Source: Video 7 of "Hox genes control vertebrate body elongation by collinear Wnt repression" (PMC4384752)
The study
The authors electroporate DNA into the precursors of the paraxial mesoderm (the tissue that forms somites), in the epiblast of the anterior primitive streak of chicken embryos cultured outside the egg. They film the embryos and test what posterior Hox genes and Wnt/βcatenin signalling do in axis elongation.

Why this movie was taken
It compares three electroporated embryos side by side. Left: Hoxd10mutH, a control Hoxd10 mutated so that it cannot bind DNA. Middle: Hoxd10. Right: Hoxd10 plus βcatLEF, a construct that activates the Wnt/βcatenin pathway. Green is H2B-Venus, a nuclear fluorescent protein made from the same construct as the Hox gene, marking electroporated cells and their descendants. Purple is bright-field, merged from several fields and focal planes. Ventral view, anterior up, from stage 6 HH onwards. The printed clock, read as hours:minutes, runs from 00:01 to 15:49, about 12 min per frame over 80 frames. No scale is given.

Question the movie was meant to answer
How do axis elongation and the distribution of the electroporated cells compare among the three conditions over time?

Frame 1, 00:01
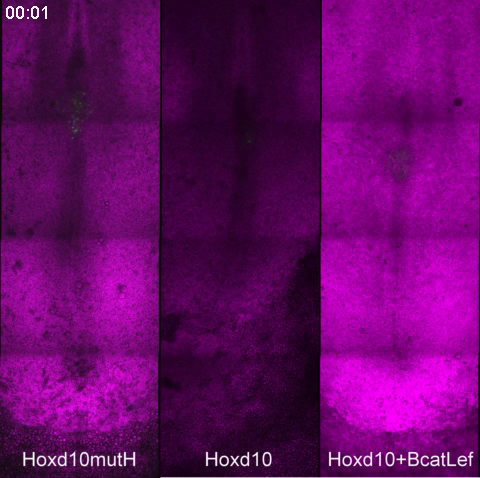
Each panel shows a gastrulating chick embryo. Epiblast cells converge on the primitive streak, lose their epithelial organisation and ingress to form mesoderm. Cells entering through the anterior streak, just behind the node, supply the paraxial mesoderm. Normally some precursors stay in the epiblast while their descendants leave on both sides to build presomitic mesoderm and then somites. As the node and streak regress tailward, new axis is laid down ahead of them, in their wake, so elongation depends partly on how fast this pool is released. Earlier chick work showed that Hoxb genes, activated in sequence, set the timing of ingression (reviewed in PMC12273642), while Wnt/βcatenin signalling supports mesoderm formation. The experiment asks whether Hoxd10 alters this flow through DNA binding, and whether activating the Wnt pathway changes its effect.

For now, the streak is a dense midline band in all three embryos, with pale area pellucida around it. In the control, midline tissue already extends ahead of the dark node, so regression has probably begun. H2B-Venus nuclei sit in a compact cluster on the anterior streak in the control, only one or two are detectable beside the midline with Hoxd10, and a faint patch straddles it with Hoxd10 plus βcatLEF. No labelled streams extend into the flanks yet, so most precursors have probably not dispersed. The faint signal probably reflects reporter still accumulating, so cell numbers cannot yet be compared.

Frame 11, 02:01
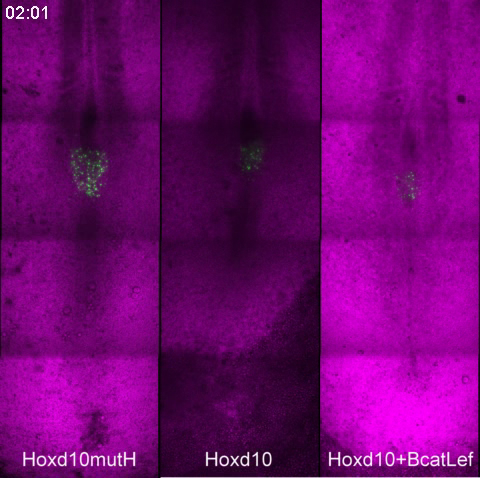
The node and anterior streak are regressing in all three embryos, and the labelled precursors travel with them, staying just behind the dark node as midline tissue lengthens in front. The control population moves farthest, but its posterior tissue also shifts tailward, so expansion or drift of the whole embryo contributes and elongation rates cannot yet be ranked.

Segmentation is also beginning. In the control, the first furrows now cross the paraxial mesoderm on both sides of the midline ahead of the node, and fainter banding or blocks appear at this level in the other two embryos. The three embryos therefore start making visible somites at roughly the same time.

More nuclei become detectable in the Hoxd10 embryo, and those in the control brighten steadily. This supports the earlier view that H2B-Venus was still accumulating; division may add cells, but two hours is short for it to account for most of the gain.

The control precursors form a shield, broad near the node and tapering back along the streak. Its anterior flanks may hold the first cells leaving the midline, though the epiblast and ingressed mesoderm cannot be separated in this view. The Hoxd10 and Hoxd10 plus βcatLEF groups remain narrower. That would fit delayed ingression, but differences in electroporated area could explain it equally well. No embryo yet shows clear lateral streams.

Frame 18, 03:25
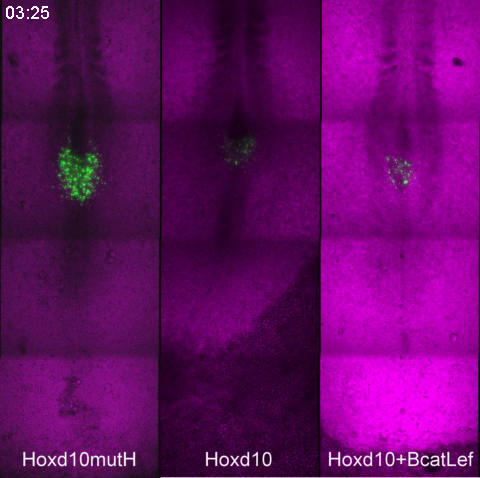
Paraxial mesoderm is now segmenting in all three embryos: paired somite blocks show clearly on both sides of the midline ahead of the node. All three embryos were abruptly shifted headward in the field partway through, so the clusters' raw positions hide regression. Between shifts the nodes and labelled cells still move tailward, and in the control and Hoxd10 plus βcatLEF embryos they draw away from the somites, so the axis is lengthening.

The control precursors have broadened into a heart shape whose two anterior lobes flank the rear of the node, with a few nuclei ahead of them. These cells have probably ingressed and begun entering presomitic mesoderm, while the midline cells behind would keep supplying them. H2B-Venus still accumulates strongly here.

Both Hoxd10 groups also widen slightly and send nuclei to the sides, so some cells there may be leaving too. Their smaller, dimmer populations still prevent a fair comparison of ingression, and the Hoxd10 signal dims at the shift, which could be focus.

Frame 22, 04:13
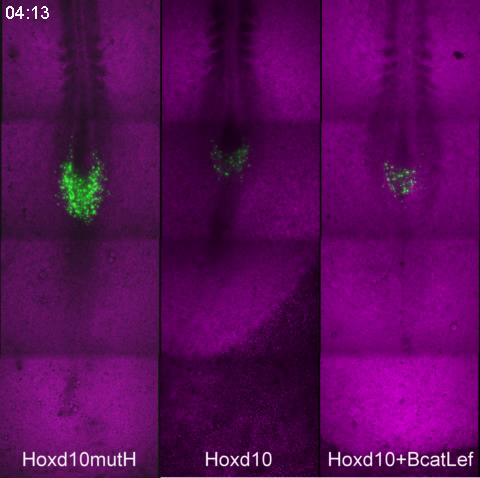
The paraxial mesoderm precursors are now probably sorting into two fates in all three embryos: some move out beside the regressing node, while others remain behind it on the midline. The split is clearest in the control. Its leading cells stay roughly level with where they were, while the rear of the population retreats with the streak, stretching the heart into two horns that flank the node. Cells that have ingressed would be left in presomitic mesoderm this way, while a midline reserve travels tailward.

The Hoxd10 precursors also open into a notched shape around the node and become easier to see. This weakens any reading that Hoxd10 blocks lateral exit, though it could still slow it. With Hoxd10 plus βcatLEF, the cells spread only slightly and the notch stays shallow, so no rescue can be read.

Somite boundaries sharpen and probably extend tailward, most clearly with Hoxd10. All three axes still elongate, but tissue ahead of and behind the cells also drifts apart, so this short interval cannot rank them.

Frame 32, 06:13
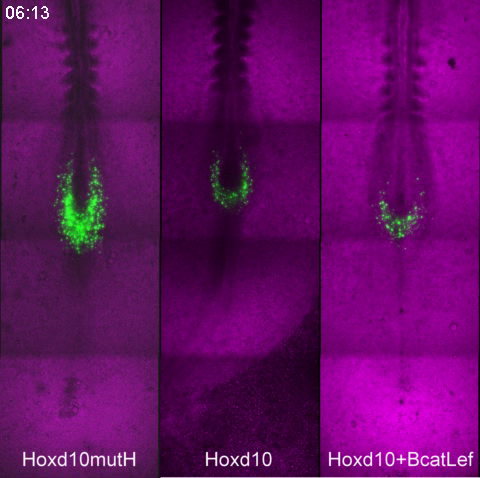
The labelled precursors in all three embryos are now laying down two trails of mesoderm as the node and streak retreat. The leading cells lag while the rear moves tailward, drawing each population into a U around the node. Arms flanking the midline fit cells that have ingressed and are being left in presomitic mesoderm, while those at the base probably include precursors still feeding them.

The control keeps a thick base, whereas the Hoxd10 base has thinned as its arms lengthened. This further weakens any idea that Hoxd10 blocks exit, although slower exit remains possible. With Hoxd10 plus βcatLEF, the shallow notch has deepened and its arms flare wider but remain sparse; this catch-up cannot be credited to Wnt activation.

The somite series extends tailward by roughly one or two pairs. The labelled base also draws away from the established somites in every embryo, so all axes lengthen. Streak tissue behind the cells moves tailward too, clearly with Hoxd10 plus βcatLEF, so its larger displacement need not mean faster elongation.

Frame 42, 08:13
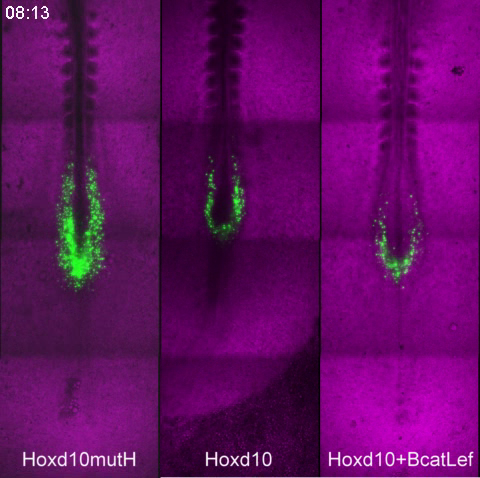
Each labelled population is now being drawn out along the lengthening axis. The leading cells move tailward much less than the bases following the retreating node, so the horns lengthen into long arms flanking the midline. Ingressed cells left behind in presomitic mesoderm would produce this pattern. With Hoxd10 plus βcatLEF, the unsegmented mesoderm also narrows toward the midline as about two somite pairs form, bringing segmentation closer to the first labelled cells, though none is clearly inside a somite yet.

Measured against existing somites, the control base retreats farthest, and both Hoxd10 bases cover only about four-fifths of its distance. This first hint of a ranking fits slower elongation with Hoxd10 but shows no relief by Wnt activation: the βcatLEF label travels farther than the Hoxd10 label partly because that embryo's somites shift tailward too, while those of the Hoxd10 embryo shift headward. It rests on one embryo each.

The Hoxd10 base looks sparse beside its well-populated arms, but a faint group of nuclei lies behind the U, so its midline reserve is not empty. Control and Hoxd10 plus βcatLEF keep denser bases. In the control, a dense, sharp-fronted stripe of labelled cells also lines the inner edge of one arm, running forward from the base; its tissue layer cannot be resolved.

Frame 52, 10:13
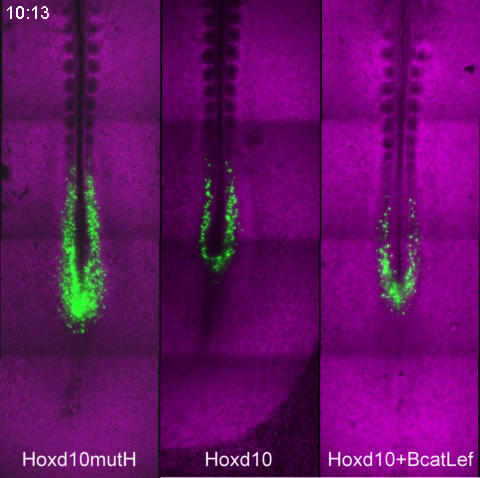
The labelled precursors keep feeding mesoderm behind the retreating node in all three embryos, while segmentation closes in on the first cells deposited. In the control, about two somite pairs form, bringing the somite border close to the leading labelled cells, whose arms hug the midline as presomitic mesoderm probably narrows and compacts. None is clearly inside a somite.

The Hoxd10 base now carries a distinct tuft of nuclei behind the U. These cells may be retained precursors, but their tissue layer cannot be resolved.

The control population lengthens most, and its base also retreats farthest from the existing somites. Both Hoxd10 groups lengthen by about a fifth less and retreat less, the βcatLEF embryo if anything least. Unlabelled tissue flanking the posterior streak moves tailward in every embryo, including the control, and faster the farther back it lies, so the whole posterior region is stretching rather than the label sliding over a fixed streak. Slower elongation with Hoxd10 remains plausible, and this interval again shows no relief by Wnt activation.

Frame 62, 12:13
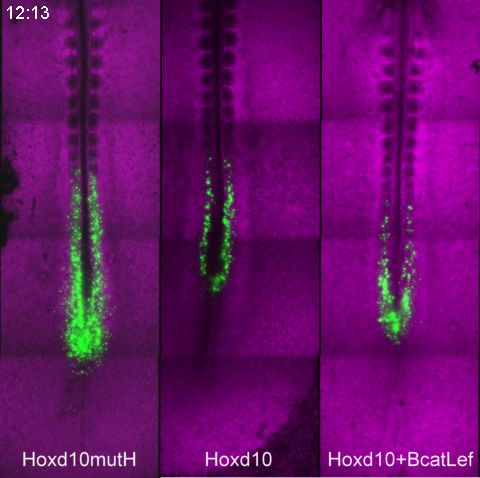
The labelled precursors keep releasing cells into presomitic mesoderm as the axis extends, and segmentation now reaches the mesoderm they have built. In the control, one or two new somite pairs bring the border up against the leading H2B-Venus cells, though none lies clearly inside a finished somite. These leading cells barely move while the base retreats, so the arms lengthen and draw closer to the midline. The control base is less tightly packed, as expected if its cells are being spread along the axis, yet it remains a large posterior pool.

Both Hoxd10 populations lengthen only about two-thirds as much as the control, and both bases retreat from existing somites about four-fifths as far. This again fits slowing by Hoxd10, with no sign that Wnt activation relieves it, but each condition is one embryo and the control had far more labelled cells. Posterior tissue moves tailward in all three. Hoxd10's tuft persists behind the node, joined to one arm and separated by a gap from the other. The open side could mean few cells are being fed there, or simply sparse labelling.

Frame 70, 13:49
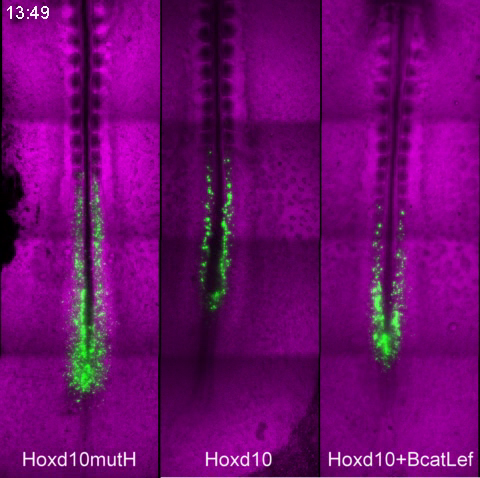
The axis keeps extending from the tail end while paraxial mesoderm is segmented at the front of the labelled trail. In the control, roughly one more somite pair forms and its boundary now meets or overlaps the first H2B-Venus cells, so the earliest labelled mesoderm is probably entering somites. Those cells move much less than the base as it retreats, and a large posterior pool remains. The control signal falls abruptly near 13:00 together with its background, a change of imaging or display, so it does not show cells being lost.

The dense, sharp-fronted stripe beside the control midline is still there, and its front slides tailward at just over half the base's speed. Unlabelled tissue flanking it at the same level drifts tailward at a similar pace, so its movement alone does not set it apart. It may be caudal neural epithelium or late-ingressed medial mesoderm, so not all midline label need be precursors.

Measured against existing somites, the two Hoxd10 bases retreat by similar distances, both about seven-tenths of the control's. Slower elongation with Hoxd10 still fits, and there is again no sign of relief by Wnt activation. Hoxd10's tuft persists behind the node, still joined to one arm, so cells could still be passing outward on that side.

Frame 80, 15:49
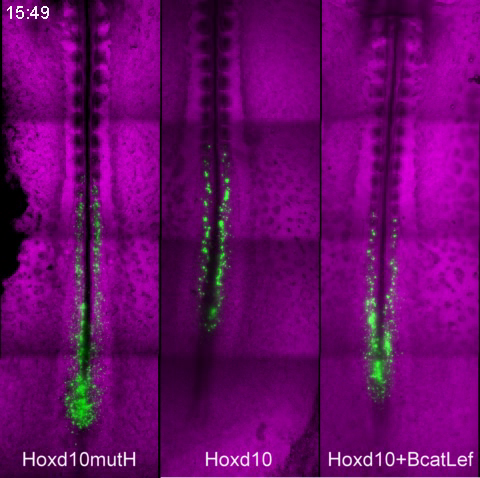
The axis is still lengthening from its tail end, and segmentation has now reached the first labelled mesoderm in all three embryos. In the control, H2B-Venus cells lie inside the youngest clear somites, on one side bounded in front and behind. With Hoxd10, the foremost nucleus on one side sits in a newly bounded block, and with Hoxd10 plus βcatLEF the first cells lie at the block now forming. Some descendants of the labelled precursors therefore probably reach somites in every condition.

Control precursors gather into a rounded posterior bulb as the flanking mesoderm narrows. The midline stripe lengthens because its front lags the bulb, which fits neural tissue extending, though medial mesoderm remains possible. The labelled trails lengthen by similar amounts in all three embryos, partly because the dimming front of the control trail hides some of its gain. Measured from existing somites, which drift headward with Hoxd10, the control base still retreats farthest, though the βcatLEF base comes closer to it than before. The control trail ends longest, while the two Hoxd10 trails are similar. Hoxd10 keeps a small tuft and sparse arms; with βcatLEF a denser midline group persists.

Overall, slower elongation with Hoxd10 is plausible, but its rescue by Wnt activation is not established here. Unequal labelling and one embryo per condition also leave delayed ingression unproven.

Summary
Paraxial mesoderm precursors in the anterior streak release cells that become presomitic mesoderm, while others travel tailward behind the retreating node; segmentation follows from the front. At 00:01 H2B-Venus marks only small midline patches. The first somite furrows appear by about 02:01, and paired somites are clear in all three embryos by 03:25, when the control patch has become heart-shaped as the reporter accumulates. From 04:13 to 06:13 each population opens into a U: leading cells stay behind while the base retreats, as expected if cells ingress and are left beside the midline. By 08:13 these arms are long, and they lengthen and narrow until the end. Somite formation reaches the leading control cells between 12:13 and 13:49 and the first labelled cells of both Hoxd10 embryos by 15:49, so some labelled cells probably enter somites in every condition. At 15:49 the control retains a large posterior bulb, Hoxd10 a small tuft, and Hoxd10 plus βcatLEF a denser midline group. Retention fits a self-maintaining precursor pool, but the tissue layers are not resolved.

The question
The movie answers this partly. From 06:13 to 15:49 both Hoxd10 bases retreat from existing somites about four-fifths as far as the control base, and the control trail is longest at 15:49. This fits slowing by Hoxd10 that needs DNA binding, although the control patch was also larger from the start. The Hoxd10 plus βcatLEF cells end farther tailward than the Hoxd10 cells, but they started farther tailward and the Hoxd10 embryo drifted headward. Against the somites the two retreat equally far, and their final trails are similarly long, so rescue is not shown. Labelled cells form arms and a posterior group in every embryo (08:13, 15:49), ruling out a complete block to exit. Delayed ingression remains unproven with unequal labelling and one embryo each.

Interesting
1. Tailward movement of unlabelled tissue flanking the axis rises smoothly from almost none beside the somites to nearly the speed of the labelled base behind it, in all three embryos (06:13–15:49). Elongation may therefore be spread along the presomitic region rather than confined to the tail end, although lower layers could be sliding with it. I am sure of the gradient, unsure which tissue drives it. Tracking labelled mesoderm, epiblast and endoderm separately would test this.

2. A dense, sharp-fronted stripe runs beside the control midline ahead of the base (08:13–15:49), moving at a pace close to that of the tissue beside it. It may be neural tissue supplied by bipotent neuromesodermal progenitors, which in chick lie in the anterior streak epiblast (PMC8260230), or late medial mesoderm. I am sure it exists, unsure what it is. Sections stained for SOX2, Brachyury and TBX6 would decide.

3. Control nuclei scatter around the posterior bulb, whereas Hoxd10 cells form tighter, clumpy arms. Hoxd10 could reduce cell mixing, but sparse clones could look similar. Confidence is low. Tracking single cells relative to their neighbours at matched labelling density would test it.

